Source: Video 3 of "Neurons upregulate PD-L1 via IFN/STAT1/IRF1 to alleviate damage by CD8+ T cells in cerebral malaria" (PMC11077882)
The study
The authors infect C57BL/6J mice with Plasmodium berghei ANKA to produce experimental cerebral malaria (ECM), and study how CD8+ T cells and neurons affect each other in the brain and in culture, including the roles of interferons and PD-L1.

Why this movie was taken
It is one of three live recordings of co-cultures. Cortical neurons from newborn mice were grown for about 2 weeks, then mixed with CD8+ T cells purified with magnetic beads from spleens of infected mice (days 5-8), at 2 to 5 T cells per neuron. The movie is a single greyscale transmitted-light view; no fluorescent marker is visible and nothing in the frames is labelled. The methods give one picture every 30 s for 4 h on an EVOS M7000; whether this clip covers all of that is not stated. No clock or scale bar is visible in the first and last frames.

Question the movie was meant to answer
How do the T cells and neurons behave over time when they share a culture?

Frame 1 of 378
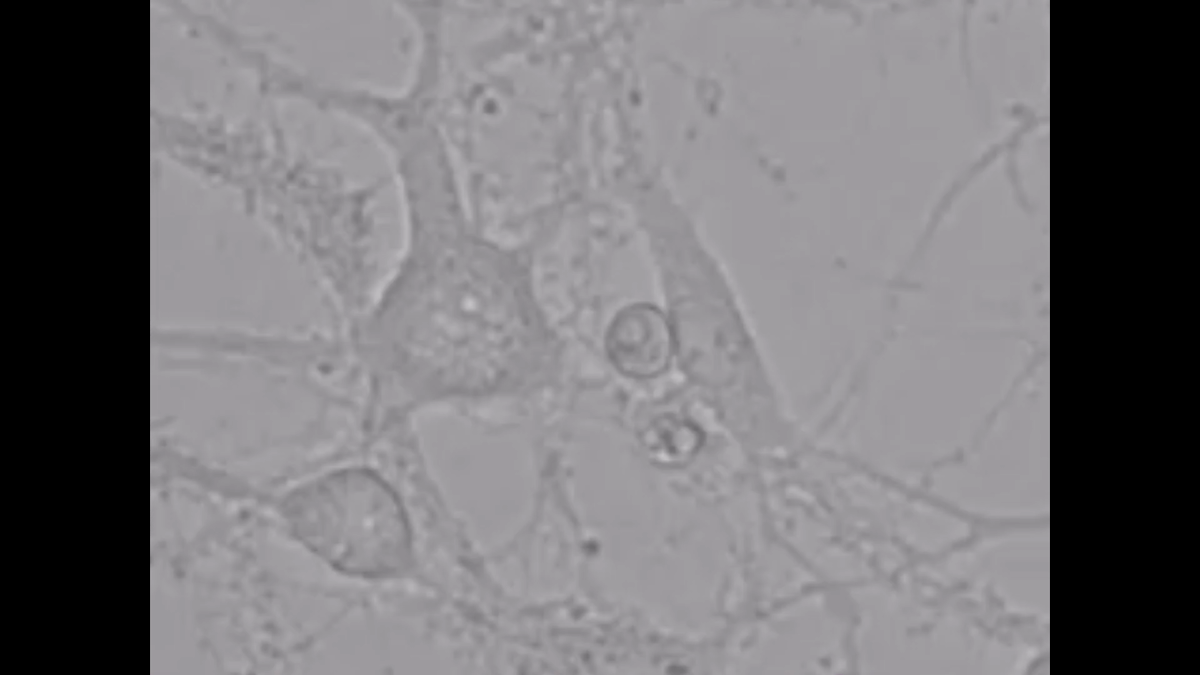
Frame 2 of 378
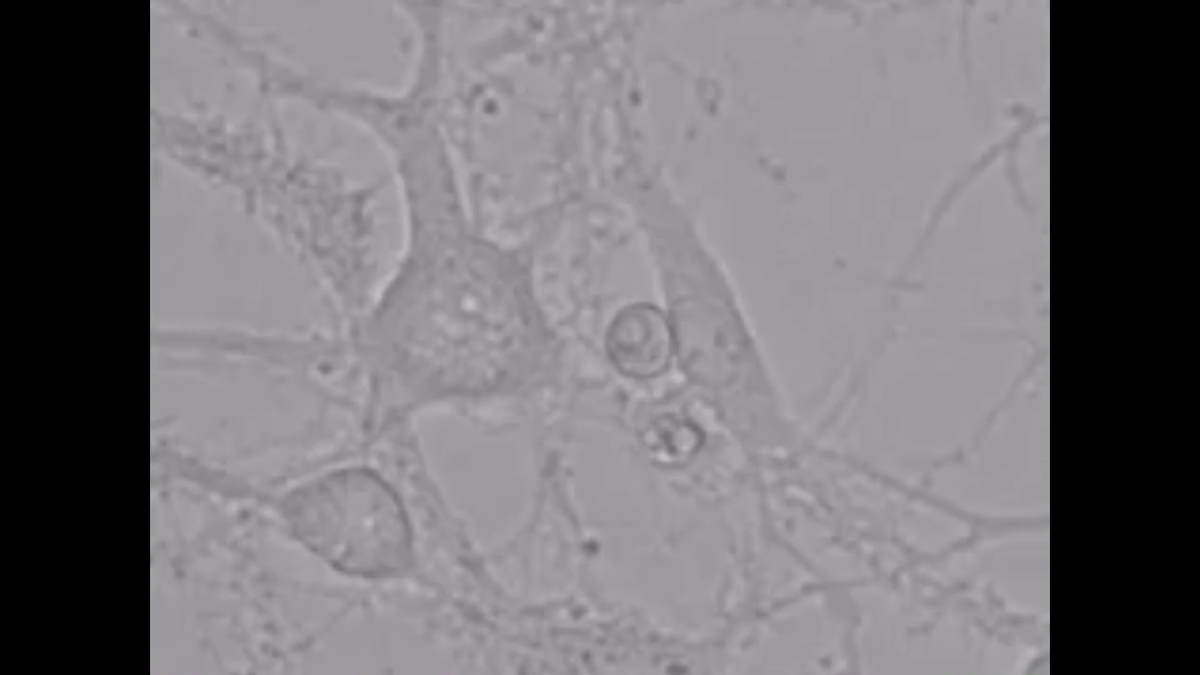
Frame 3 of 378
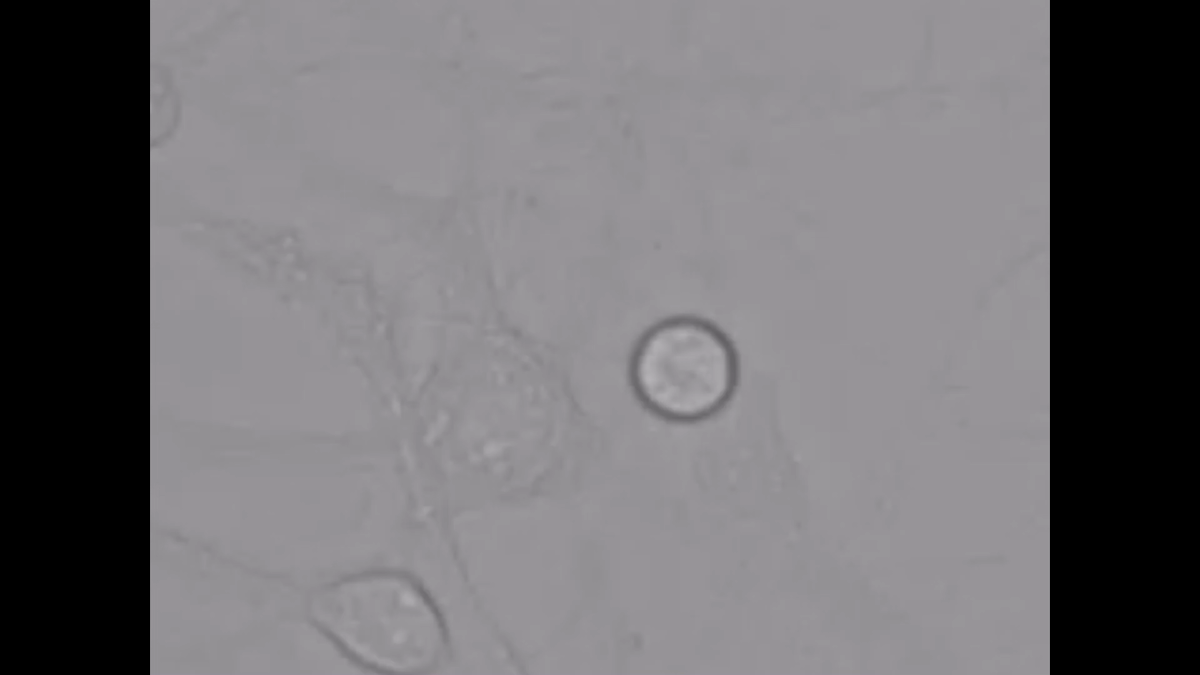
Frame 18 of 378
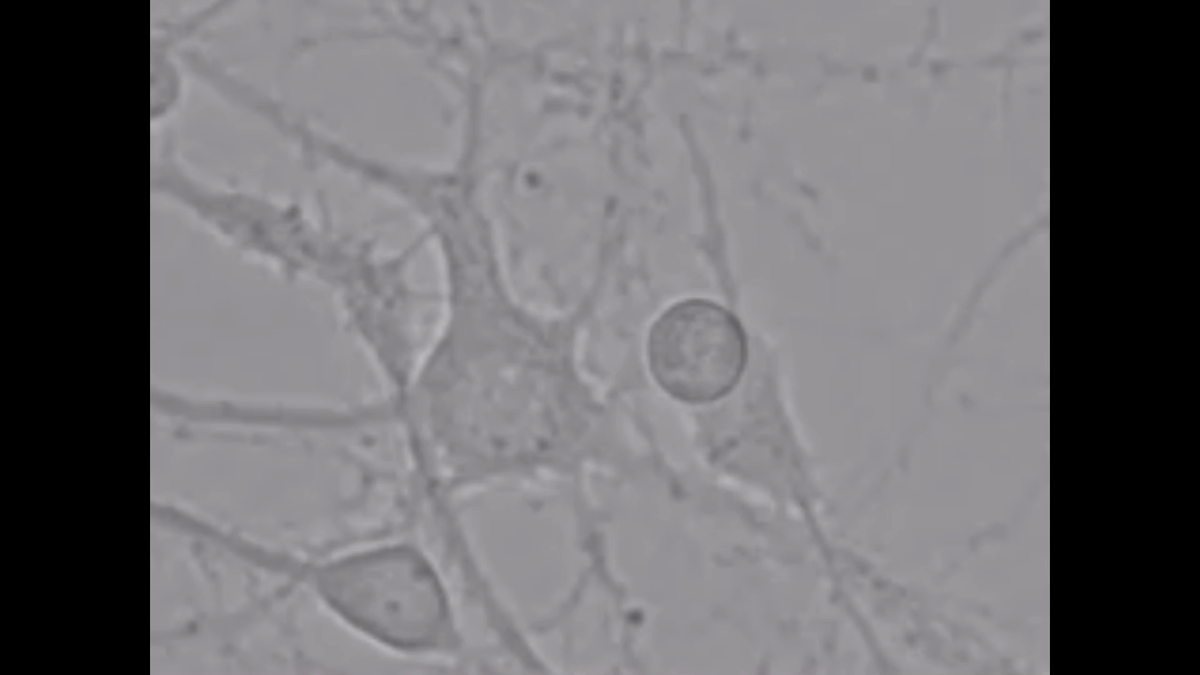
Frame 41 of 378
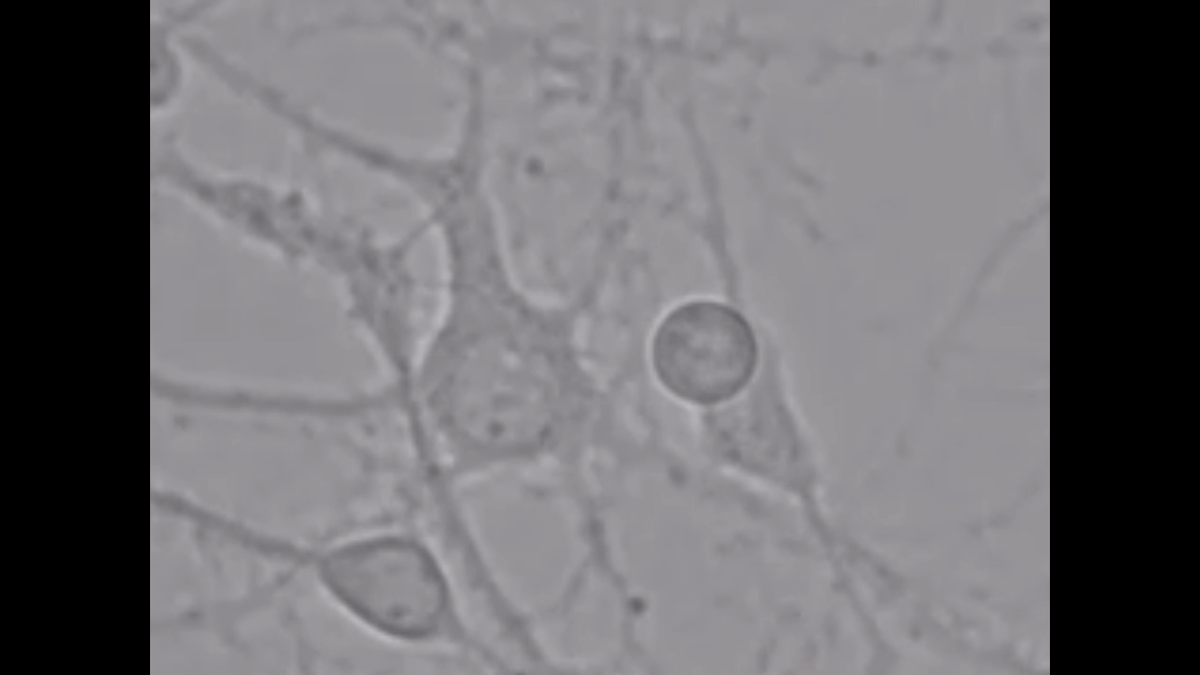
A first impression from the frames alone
The opening still may come from after the clip and show the later fate of the daughters. Seen: from frame 18 to 378 the fixed dark particle below the large soma drifts steadily up and toward the left edge. In frames 1-2 it lies further along that same direction than at the end. Those frames also hold two bodies, one above the other beside the spindle-shaped neuron, spaced much like the final daughters: a compact cell smaller than a daughter and a vacuolated body. Inference: if the still is later, one daughter may have shrunk and the other become vacuolated or died, so the T cells rather than the neuron would be what deteriorates. Stage repositioning before the recording, with unrelated cells, explains it equally well.

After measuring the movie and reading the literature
Out-of-sequence opening picture; its time is unknown
The first two frames of this one movie are a single picture of the same field taken at another time, showing a small round cell and a vacuolated body near where the two daughter T cells end up; whether it was taken before or after the clip, and whether these are the daughters, cannot be told from the pixels.

In Video 3 one large round cell divides and leaves two daughters beside a spindle-shaped neuron. The recording proper begins at frame 3. Frames 1-2 are one picture of the same field: two fixed particles and the neuron layout coincide. It holds a compact cell (about 70 px) and a smaller vacuolated body (about 52 px); the clip ends with two intact daughters (about 74 and 84 px). So the observation stands, with caveats: the compact cell is only marginally smaller than a daughter, and the bodies lie about 40 and 80 px from the daughters once the field is aligned. This is one still and one division; neither of two other movies opens with such a picture.

Whether the still is later could not be settled. Raw times and later frames are unavailable, and both pixel tests of order failed their controls. Drift late in the clip points toward the still (42 against 44.5 deg), and drift in both other movies slows in a nearly fixed direction. But within this movie past drift missed the direction of later drift by 14-38 deg at all four points tested, so the match is weak. The implied gap, 356-388 frames, would overrun the stated 4 h if each frame is 30 s. Tissue deformation scores the still 0.40-0.84 between early and late, with large residuals and no late preference once common shift is removed. That neither supports nor excludes a later time, because states known to be later or earlier than the fitted span also failed to score outside it. Patch similarity is flat, and the spindle neuron is broader in the still than in the clip. I put 'after' at 50-55%, and 'after, and these are the daughters' at about 22-25%. No death is recorded in sequence: both daughters look intact at frame 378. Cause and mode of death are untested.

The paper uses Video 3 for proliferation; its Discussion already says such T cells die after 3-4 h, by enlargement and permeability, and its Methods say pictures were joined in Clipchamp. Figures 1, 2, 6 and the graphical abstract do not show this recording; the supplementary figure file could not be opened. Related imaging reports T-cell death in 3-6% of tracks, and unequal daughter lifetimes are built into models.

Verdict: a real splice, its time unknown. Its main use is as a warning not to read frames 1-2 as the starting state.

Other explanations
1. Taken before recording, then dish or stage moved, with unrelated cells (about 45%). For: it comes first; repositioning gives any offset; tissue differs from both ends more than the ends differ from each other. Against: no visible remnant of the vacuolated body at that place in frames 8-12 (by eye); the still lies opposite to backward extrapolation of drift, though a move would remove that objection.
2. Later picture, but the bodies are other T cells or debris (about 25-30%, part of 'after'). For: offsets of 40-80 px, T cells are motile. Against: nothing decisive.
3. Different field (rejected, under 1%): particle pair and neuron layout coincide.
4. Focus alone (rejected): it cannot turn one large round cell into two small bodies or move the field about 80 px.

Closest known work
PMC11077882 (opened) is nearest: same cells, and it already states that T cells die after contact and proliferation. It differs in blaming enlargement, whereas the still shows a compact cell and a vacuolated body. PMC8100528 (opened): human activated CD8 T cells on neural cells for 2 h; dying cells were 3-6% of tracks; no division-then-death sequence in the passages read. PMC9960285 (opened): mouse CD8 T cells with cortical neurons, migration and dwelling; no daughter death in the passages read. PMC6426761 (opened): model in which one CD8 daughter may die earlier than its sister. PMC3706991 (abstract only): neural stem cells cause Fas-mediated death, mainly of CD4 T cells. Left as new: only the out-of-sequence still, an editing matter.

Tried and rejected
Neurite features as a clock: arches and thin fibres come and go with focus. Patch similarity over time: flat. Tissue deformation: orders windows inside the clip but failed its hold-out for states outside the fitted span. Drift direction: failed as a sharp predictor in its hold-out. Looking for daughter death inside the clip: none by frame 378. Timestamps: none with the decoded frames. The per-patch printout in a check was cut off; a check gives the summary.

